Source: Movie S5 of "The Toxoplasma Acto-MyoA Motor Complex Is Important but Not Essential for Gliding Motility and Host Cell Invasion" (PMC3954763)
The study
Toxoplasma is a single-celled parasite that lives inside host cells. The authors remove genes for parts of its actin-myosin machinery, including the motor protein myosin A (MyoA), and test gliding, host cell invasion and egress.

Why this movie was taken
It is one of several time-lapse recordings used to compare parasites without MyoA (myoA KO) with control parasites (RH Δhxgprt) at host cells. This one shows myoA KO tachyzoites. Parasites were released from their old host cells by scraping and passing through a needle, then added to human foreskin fibroblasts (HFF); events were observed after about 20 min, once parasites had settled. Live imaging at 37 °C and 5% CO2, 40× objective. Single greyscale panel; no fluorescent marker is mentioned for this movie and the frames look like transmitted light. Recorded at one frame per second; the printed clock is minutes:seconds, 00:00 to 10:14. Many frames seem to be repeats. Scale bar 5 µm. No label identifies individual objects.

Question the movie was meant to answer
What does a parasite without MyoA do at a host cell, and how do its position, shape and movement change over time?

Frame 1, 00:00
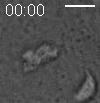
Toxoplasma tachyzoites are crescent-shaped, polarised cells that must enter a host cell to multiply. In wild-type parasites, micronemes at the apical end secrete adhesins that grip the host surface. MyoA, anchored in the glideosome beneath the plasma membrane, pulls on short actin filaments coupled to those adhesins, so the parasite glides forward. During invasion, the same force is thought to drive it through a ring-like moving junction into a vacuole made largely from host membrane, usually within about half a minute. Here MyoA is missing, so the test is whether a parasite can still move or enter, and how slowly or abnormally.

At the start, one tachyzoite lies on or against what is probably a thin, spread region of fibroblast, whose dark granules are likely host vesicles or organelles. It keeps the normal curved body, about 5–6 µm long, tapering to a sharp tip that is probably apical, so losing MyoA has not abolished its basic shape. It shows no constriction that would mark a moving junction. The irregular, lobed body nearby could be clustered or damaged parasites, or host material. A single frame cannot show whether the crescent is attached, gliding or already inside.

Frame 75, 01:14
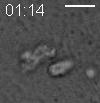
The parasite glides without MyoA. Between 00:00 and 00:36 its narrow tip leads and the body follows along a curve that matches its own bend, while the lobed body stays nearly in place. Drift is therefore unlikely: the crescent is attached outside the host and pushing forward, and its leading tip is very probably apical. This resembles the circular gliding of normal tachyzoites, but it covers only about 7 µm in 74 s, roughly 0.1 µm/s, whereas wild-type parasites typically glide at around 1 µm/s or more. Another motor, perhaps MyoC, or a myosin-independent force may be supplying the traction.

From 00:48 the parasite advances less and its outline changes from a crescent to a straighter, blunter oval, about 4 µm long by 01:14. It has probably rolled about its long axis or tilted its apex toward the host. Early entry is possible, but no constriction is clear. The round body that appears behind it has no visible connection to the parasite and could be a floating particle or another cell.

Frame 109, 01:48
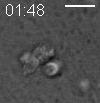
The parasite has almost stopped advancing and is probably tipping upright on the host surface. Its leading end moves only a fraction of a micrometre while the trailing end draws in. Most of the change comes by 01:36, leaving a rounded profile about 2 µm wide with a faint, out-of-focus extension behind. A tachyzoite is unlikely to lose so much length by shrinking, so its long axis has probably turned toward the line of sight.

In normal parasites, apical attachment and reorientation come before entry, whereas upright twirling pivots on the rear end. Here the steadier leading end favours apical contact, but which end is raised is uncertain. The bright arc could be the rim of a tilted cell or the edge of a part already entering; without a clear constriction, invasion remains unproven.

The round body shifts several micrometres and goes in and out of focus without carrying the parasite along, so it is probably floating free.

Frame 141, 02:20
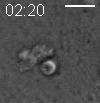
The parasite now holds an upright, nearly end-on posture and stays anchored in one place. The faint extension behind it fades, mostly by about 02:04, leaving an almost circular profile roughly 2.5 µm across, close to the width of a tachyzoite. The body has probably finished tipping, so most of its length lies along the line of sight. It shifts only about half a micrometre toward the lobed body, too little to count as clear gliding.

The bright arc stays on the same side, so nothing here shows twirling, although optical shading could hide rotation of such a round profile. The ring is best read as the cell's outline, not as a moving junction. A wild-type parasite could complete entry in this half minute; this one may be held by apical adhesion without enough force to penetrate, but slow entry straight down would be hard to see.

The round body drifts away, supporting the view that it was floating free.

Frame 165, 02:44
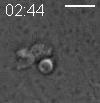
The parasite remains upright and held in place, and seems to settle into a more exactly end-on posture. Its rim, open on the side facing away from the bright arc at 02:20, closes into a nearly complete ring by about 02:32 and stays that way, while the profile remains about 2.3–2.5 µm wide. A last few degrees of tilt would explain this, though a small change in focal height could also do so.

The parasite shifts about half a micrometre, but the lobed body moves much of that distance in the same direction while nearby host granules barely move. The two may therefore touch or share a moving patch of host surface, so this is weak evidence for gliding.

The ring outlines the whole cell and does not narrow, so it still gives no sign of a moving junction. More than a minute after tipping, the parasite probably has firm adhesion at one end but no visible progress into the host; penetration along the line of sight remains possible.

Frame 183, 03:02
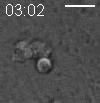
The parasite stays upright but creeps slowly over the host, and probably rocks or turns slightly on its attached end. Its bright arc shifts gradually from one flank toward the side facing the lobed body, and by 03:02 the rim has dimmed on the opposite side. The closed ring at 02:44 was therefore not a lasting end-on posture. A few degrees of tilt or a partial turn about the long axis could explain this, but so could a focus change, and one small shift of the arc is not sustained twirling.

The parasite moves only about 0.3–0.4 µm in this interval, but it keeps the same direction: since about 02:08 it has gone roughly 1.3 µm while the nearest host granule has kept its place. Its attachment is thus firm but not fixed. Weak traction by the parasite or a pull from the material it touches could both produce a creep of about 1.4 µm per minute. The far part of the lobed body swings by more than 1 µm and changes outline, while its part beside the parasite stays nearly still. This makes it look like flexible, loosely attached material, and weakens the idea that both ride one moving patch of host surface.

The parasite's width remains near 2.4 µm with no constriction, so it shows no visible progress into the host.

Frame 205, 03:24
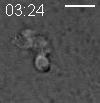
The parasite stays attached but leans slightly away from its end-on posture. Its profile is nearly round until about 03:12, then becomes a short oval, about 2.2 by 2.5 µm, with its long axis pointing roughly toward the lobed body. A few degrees of tilt would expose a little more of its length. It also shifts a further half micrometre in the direction of its earlier creep while host granules stay put, so slow sliding and tilting probably combine.

The far side of the lobed body swings about 2 µm away, but the edge beside the parasite hardly moves, and by 03:24 faint strands span the widening gap. The two are therefore probably tethered, perhaps by sticky membrane debris or secreted adhesive material. A pull from this loose mass could explain the tilt and part of the creep without any parasite motor.

From about 03:12 the dark edge opposite the lobed body thickens into a crescent. This could be the far, attached end coming into view as the cell leans, or only shading at its edge. The parasite shows no travelling constriction and does not shorten, so entry is not yet evident.

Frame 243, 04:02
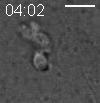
The parasite stays attached and probably leans further over its attachment point, exposing a little more of its length. Its short oval grows to about 2.2 by 2.8 µm, and a narrower end, evident by about 03:30, points toward the lobed body for the rest of the interval. Its centre shifts only about 0.4 µm while host granules barely move, so this is tilting rather than resumed gliding.

The lobed body pivots about its end nearest the parasite: its far end swings 2–3 µm, mostly by 03:36, then wavers. That looks like loose material pushed by fluid movement. Because the material joining the two persists and the parasite's narrowed end faces it, the tether could be holding the lean. Parasite-generated force is not excluded, but nothing here requires it.

The dark edge opposite the tether stays about 1 µm deep, and a small bright spot now borders it. Another parasite without MyoA, filmed in the same study, showed a similar spot beside its rounded profile a few seconds before its front sank into the host, so this may be host membrane responding at the contact site. An optical fringe is also possible. With no constriction and no change in the depth of the dark end, the parasite is not yet seen to enter.

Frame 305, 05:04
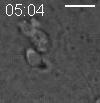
The parasite now probably begins to enter the host by its apical end. Its rounded free end swings about 1 µm away, gradually and mostly after 04:24, while the opposite end shifts only about 0.5 µm, little more than nearby host granules. The cell is pivoting on one contact site, not gliding.

By 04:44 the pale body tapers into a distinct dark front, which lengthens from about 1.0 to 1.5 µm, and the bright spot beside it becomes a curved rim. In a control and another MyoA-lacking parasite from the same study, the part already inside the host turned dark and low in contrast while the part outside stayed bright, so this front is best read as the first portion taken in. The curved rim could be host membrane raised around it: in other work, cells wrapped parasites lacking MyoA in actin-rich membrane folds before they went in (PMC5101828).

The pale part loses no length yet, because the leaning cell is exposing more of its side: the total grows from about 3.4 to just over 4 µm. Shading at the edge of a tilted cell could therefore still mimic a short dark front.

The free end now passes beside the lobed body and no longer points at the tether, so the idea that the tether holds the lean is weaker, though contact or a sideways push remains possible.

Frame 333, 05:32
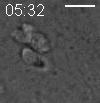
The parasite goes on sinking into the host, very slowly, and its earlier lean has largely stalled. The dark front lengthens from about 1.5 to 1.75 µm and looks more distinct from the pale body, particularly from 05:18. The pale part stays near 2.5 µm and the combined length is about 4.2–4.4 µm. The curved rim around the front also becomes more extensive, as host membrane folding around the apex would. A small further tilt could explain part of this, and the change is only a fraction of a micrometre.

The boundary between dark front and pale rear is the likely moving junction, since both a control and a faster MyoA-lacking parasite in the same study showed such a boundary while entering. It has no unmistakable pinch here, so it is a candidate to follow.

Both ends shift together by about 0.6–0.7 µm, slowly and in the same direction, but a nearby host granule moves about 0.4 µm the same way, leaving little that could be gliding.

The lobed body swings its far end 1.5–2 µm toward the parasite's free-end side, mostly between 05:08 and 05:18. The parasite neither jumps nor rotates with it, which argues against the mass driving its posture.

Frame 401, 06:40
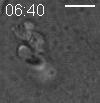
The parasite advances further into the host, unevenly. The dark front lengthens from about 1.75 to 2.2 µm by 06:40 and the pale rear shortens from about 2.5 to 2.2 µm, so roughly half of the visible body is now probably inside. Because one part gains while the other loses, this is the first exchange between them that tilt alone would not readily give. The curved rim also becomes more distinct and may be host membrane around the front.

The change is not steady. The dark front looks shorter and paler from about 06:10, and at 06:28 front and rear briefly resemble one continuous body about 5 µm long before the contrast returns within seconds. Host granules nearby stay sharp, so this was not a focus change across the field. A hazy particle appears beside the front from about 06:30 and may have passed over it; a brief slip backward is less likely, since the dark front returns at once.

The hazy particle then drifts over a host granule just beyond the rim. The parasite's rear shifts about 0.75 µm, but the granules near the apex move about 0.5 µm the same way, so little gliding is needed. No narrow waist persists at the boundary, which leaves the junction inferred rather than seen.

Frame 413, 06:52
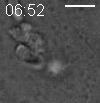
The parasite's entry slows almost to a halt while its front stays held in the host. The dark front is about 2.4 µm long, hardly more than at 06:40, though it looks thinner by 06:52, and the pale rear keeps its length of roughly 2.1–2.2 µm. Twelve seconds would be enough for a control parasite to complete most of its entry, so this pause shows how weak the driving force is here. The rear shifts about 0.3 µm, little more than nearby host granules, so no gliding is needed.

The hazy patch is a floating particle. It moves about 2 µm away from the rim by 06:46, passing over a granule that stays put, then wanders. As it leaves, the rim dims, so some of the rim's brightness at 06:40 came from this overlap. A thinner rim persists and could still be host membrane around the apex.

The lobed body's far end swings about half a micrometre, mostly after 06:50, without turning the parasite.

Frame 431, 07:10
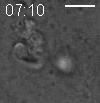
The parasite stays half inside the host and swings its free rear slightly, gaining almost nothing. The rear moves gradually by about 0.5 µm while the dark front moves only about 0.3 µm and nearby host granules barely shift. A cell gripped at its middle by a junction and still loose at the rear would bend or pivot in this way. The lobed body moves and reshapes alongside it, so a passive push or pull could supply the force.

The dark front measures about 2.5 µm and the pale rear about 2.1 µm, so entry has stalled rather than reversed. The bright rim now runs almost continuously from the rear along the flank to the front. It could be the parasite's own edge, or host membrane drawn back along the body, and transmitted light cannot separate these.

The hazy particle moves back about 1 µm, then 2–3 µm away after 06:58. It passes over a host granule that keeps its place, confirming that the particle floats above the host.

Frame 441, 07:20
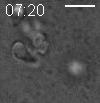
The parasite keeps its front in the host, and entry remains stalled. The dark part stays near 2.5 µm. Its rear and front both shift about 0.3–0.4 µm the same way, and a nearby host granule follows by about 0.2 µm, so no gliding is needed. By 07:20 rear and front read as one curved, tapering body about 4.5 µm long. There is no pinch between them, but the rear begins to lose brightness next to the dark part, which would fit host material creeping back over it. A slight roll could do the same.

By 07:16 the lobed body's far end lifts out of focus, and its middle pulls about 1 µm away from the parasite and resolves into rounded, vesicle-like lobes. The parasite holds its posture, so its own hold on the host, not this material, is probably what anchors it.

An elongated body about 2 µm wide appears beyond the lobed body by 07:16 and blurs by 07:20. It may be a second tachyzoite floating or tilting past, but its identity is unclear.

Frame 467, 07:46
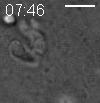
The parasite is held firmly by the host, and its still-exposed rear begins to change. The bright cap on the rear fades, mostly after 07:36, and the interior looks grainier, while the dark front stays about 2.5 µm long. Loss of brightness from the rear is what enclosure by host cytoplasm or membrane would bring, and in other work host membrane folds spread backward over parasites lacking MyoA (PMC5101828). A slight roll of the cell remains possible. The combined length is still about 4.5 µm, with no pinch.

Its rear, its front and a nearby host granule all shift by about 0.4–0.6 µm in roughly the same direction, so parasite and adjacent host move together and no gliding is needed. Floating material passes by, with the hazy particle travelling more than 5 µm, yet the parasite is not swept along.

The second body near the far end of the lobed mass repeatedly changes profile, from a curved, elongated form at least 3 µm long at 07:42 to a compact spot about 1.8 µm wide at 07:46. This strengthens the idea that it is another tachyzoite, turning end-on. It lingers, so it may be loosely attached, but passive tumbling and active motility cannot be separated here.

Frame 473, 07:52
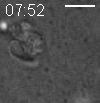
The parasite keeps its grip on the host and makes no visible progress into it, even as the loose mass folds against its flank. Its dark, probably apical front stays within about 0.2 µm of its earlier place, as does a nearby host granule. The body still tapers smoothly over about 4.5 µm without a pinch, so neither gliding nor entry is evident.

The lobed body swings its far lobes about 1.5 µm toward the parasite's rear, and by 07:50 its grainy material fills much of the gap between them. The parasite hardly turns, again pointing to its own anchorage. The mass is probably flexible debris from cells broken during release; its graininess is partly a focus effect, since host granules sharpen too.

The compact body shifts by more than 1 µm, is lost from focus by 07:50, and a smaller bright spot is there by 07:52. If they are the same object, it is moving independently of the mass, which weakens the earlier idea of loose attachment; whether it is a tachyzoite remains unclear.

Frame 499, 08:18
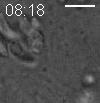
The host is probably closing over the parasite's rear, although the cell has hardly moved. The rear, pale until now, loses its remaining brightness and by 08:18 is slightly darker than its surroundings, with a thin dark outline. The dark front has lengthened to nearly 3 µm by 08:10. Its tip holds position to within about 0.3 µm, similar to the shift of a nearby host granule, and the full length remains about 4.5–4.7 µm. A rear that darkens without shortening fits host membrane drawing over it better than the body being pulled forward, though a roll of the cell could contribute. No pinch marks a junction.

The lobed mass swings its far lobes about 1.5 µm away, mostly between 07:56 and 08:00, reopening the gap it had filled. The parasite's inner flank is exposed without the cell turning, so the contact was loose and reversible.

Beside its rear, a tapering body at least 4 µm long comes into focus from 08:08 and advances to within about 1 µm by 08:18, with part of another behind it. Their size and shape suggest more tachyzoites, though continuity with the earlier visitor is uncertain. Gliding and drift cannot yet be separated.

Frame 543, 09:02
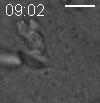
The parasite completes its entry: the last pale part of its rear disappears and the whole cell slides forward. By about 08:36 the rounded rear outline is gone and the body is dark from end to end, about 5 µm long. A control and a MyoA-lacking parasite in the same study took on this dark, low-contrast spindle form once inside. Without a membrane marker, closure of the vacuole remains inferred.

The tapered front advances about 2 µm overall, mostly between 08:30 and 08:56, and the rear follows. The nearest host granules, just ahead of the front, move about 1 µm the same way, whereas more distant granules stay put. Host material beside the parasite is therefore displaced with it, as a cell pushing inside, or a stretched host surface relaxing, would produce. The parasite still gains about 1.3 µm on the nearest granule. The lobed mass barely moves, so flow is an unlikely cause. Residual parasite traction and a host push cannot be separated.

By 08:48 the bright edge has faded on the outer flank and appeared on the inner one; the cell may have rolled or flattened as its surroundings changed.

A hazy body lies against the rear from about 08:34 to 08:42 and could have nudged it. Another elongated, probable tachyzoite reaches the rear by 09:02, too late to have started the advance.

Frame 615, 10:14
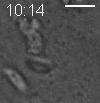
The parasite now very probably lies inside the host cell and has stopped advancing. Its front moves about 1 µm between 09:02 and 10:14, but the host granule beside it moves about 0.8 µm the same way, so the two are mostly carried together, as expected of a cell embedded in host cytoplasm. It also turns by about 10° and separates slightly from the lobed mass, which stays nearly in place and so remains outside.

The neighbour touching its rear draws back by 09:12, returns to the rear at 09:18–09:22 and leaves by 09:28. It never drags the parasite or visibly turns it, which suggests that the two do not share a surface contact.

The parasite keeps a smooth, low-contrast outline about 5 µm long, with a pale centre by 10:14. The probable tachyzoite that comes alongside, also about 5 µm long, looks brighter and stands out more, as an external parasite does. A difference in focal height could add to this contrast, but the parasite's dark appearance has lasted since entry ended. In other work, parasites lacking MyoA took about four and a half minutes on average to enter, against half a minute for those with MyoA (PMC5101828), so slow entry by this one is typical of the mutant. No vacuole membrane is resolved here.

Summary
Toxoplasma tachyzoites normally grip a host with secreted adhesins, and MyoA pulls the actin coupled to them, driving gliding and entry. Here, a parasite without MyoA kept its crescent shape (00:00) and glided about 7 µm by 01:14, more than tenfold slower than a moving control parasite in the same study. It then tipped nearly upright, probably on its apex, and stayed attached with an almost round profile until about 03:12, creeping at about 1.4 µm per minute for part of that time (03:02). It leaned over, and from about 04:44 a dark front emerged at the attached end (05:04). That front grew to about 2.5 µm by 07:10 while the pale rear shortened, then stalled. The rear lost its brightness from about 07:36 (07:46, 08:18), and by 08:36 the whole cell was dark. It then slid forward, displacing nearby host material (09:02), and ended as a still, low-contrast spindle beside a brighter, probably external tachyzoite (10:14). The sequence is best read as very slow entry, interrupted by a pause.

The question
The movie answers this well for one parasite. Without MyoA it attached, glided slowly, reoriented and, very probably, entered the host front first. Visible entry lasted about four minutes, from about 04:44 to 08:36, or up to five and a half if the dark edge seen from 03:12 was already its start. A control and a faster MyoA-lacking parasite in the same study showed the same change from bright outside to dark inside within roughly 10–15 seconds. In other work, parasites lacking MyoA averaged 267 seconds, against about 30 with MyoA (PMC5101828). The contrast briefly wavered at 06:28, no clear constriction or vacuole membrane was resolved, and tilt may affect measured lengths, so entry is inferred from contrast, lengths and shared movement with the host. MyoA therefore makes movement and entry fast, but is not essential for either.

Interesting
First, the parasite stood upright for well over a minute and a half before its front visibly sank in; the faster mutant cell did so in seconds. Apical adhesion may need little MyoA, while starting penetration does. Confidence is moderate; vertical image stacks with an apical marker would test it.

Second, the front stalled at about 2.5 µm from 07:10 to about 07:58, and the rear then darkened without shortening. Host membrane spreading over the parasite could explain this, as seen elsewhere for parasites lacking MyoA (PMC5101828), and the curved rim would be its edge. MyoC, which spreads along the parasite when MyoA is missing and supports residual invasion (PMC4231161), is another possible source of force. Confidence is low to moderate; host-membrane and RON4 markers, with host actin or MyoC removed separately, would separate them.

Third, host granules just ahead of the parasite moved about 1 µm with it during the final slide (from 08:30 to 09:02), while distant ones did not. The parasite was thus mechanically coupled to the host as entry ended. Confidence in the movement is fairly high, but its cause, pushing by the parasite or recoil of the host surface, is open; tracking host cortex and vacuole markers would decide it.

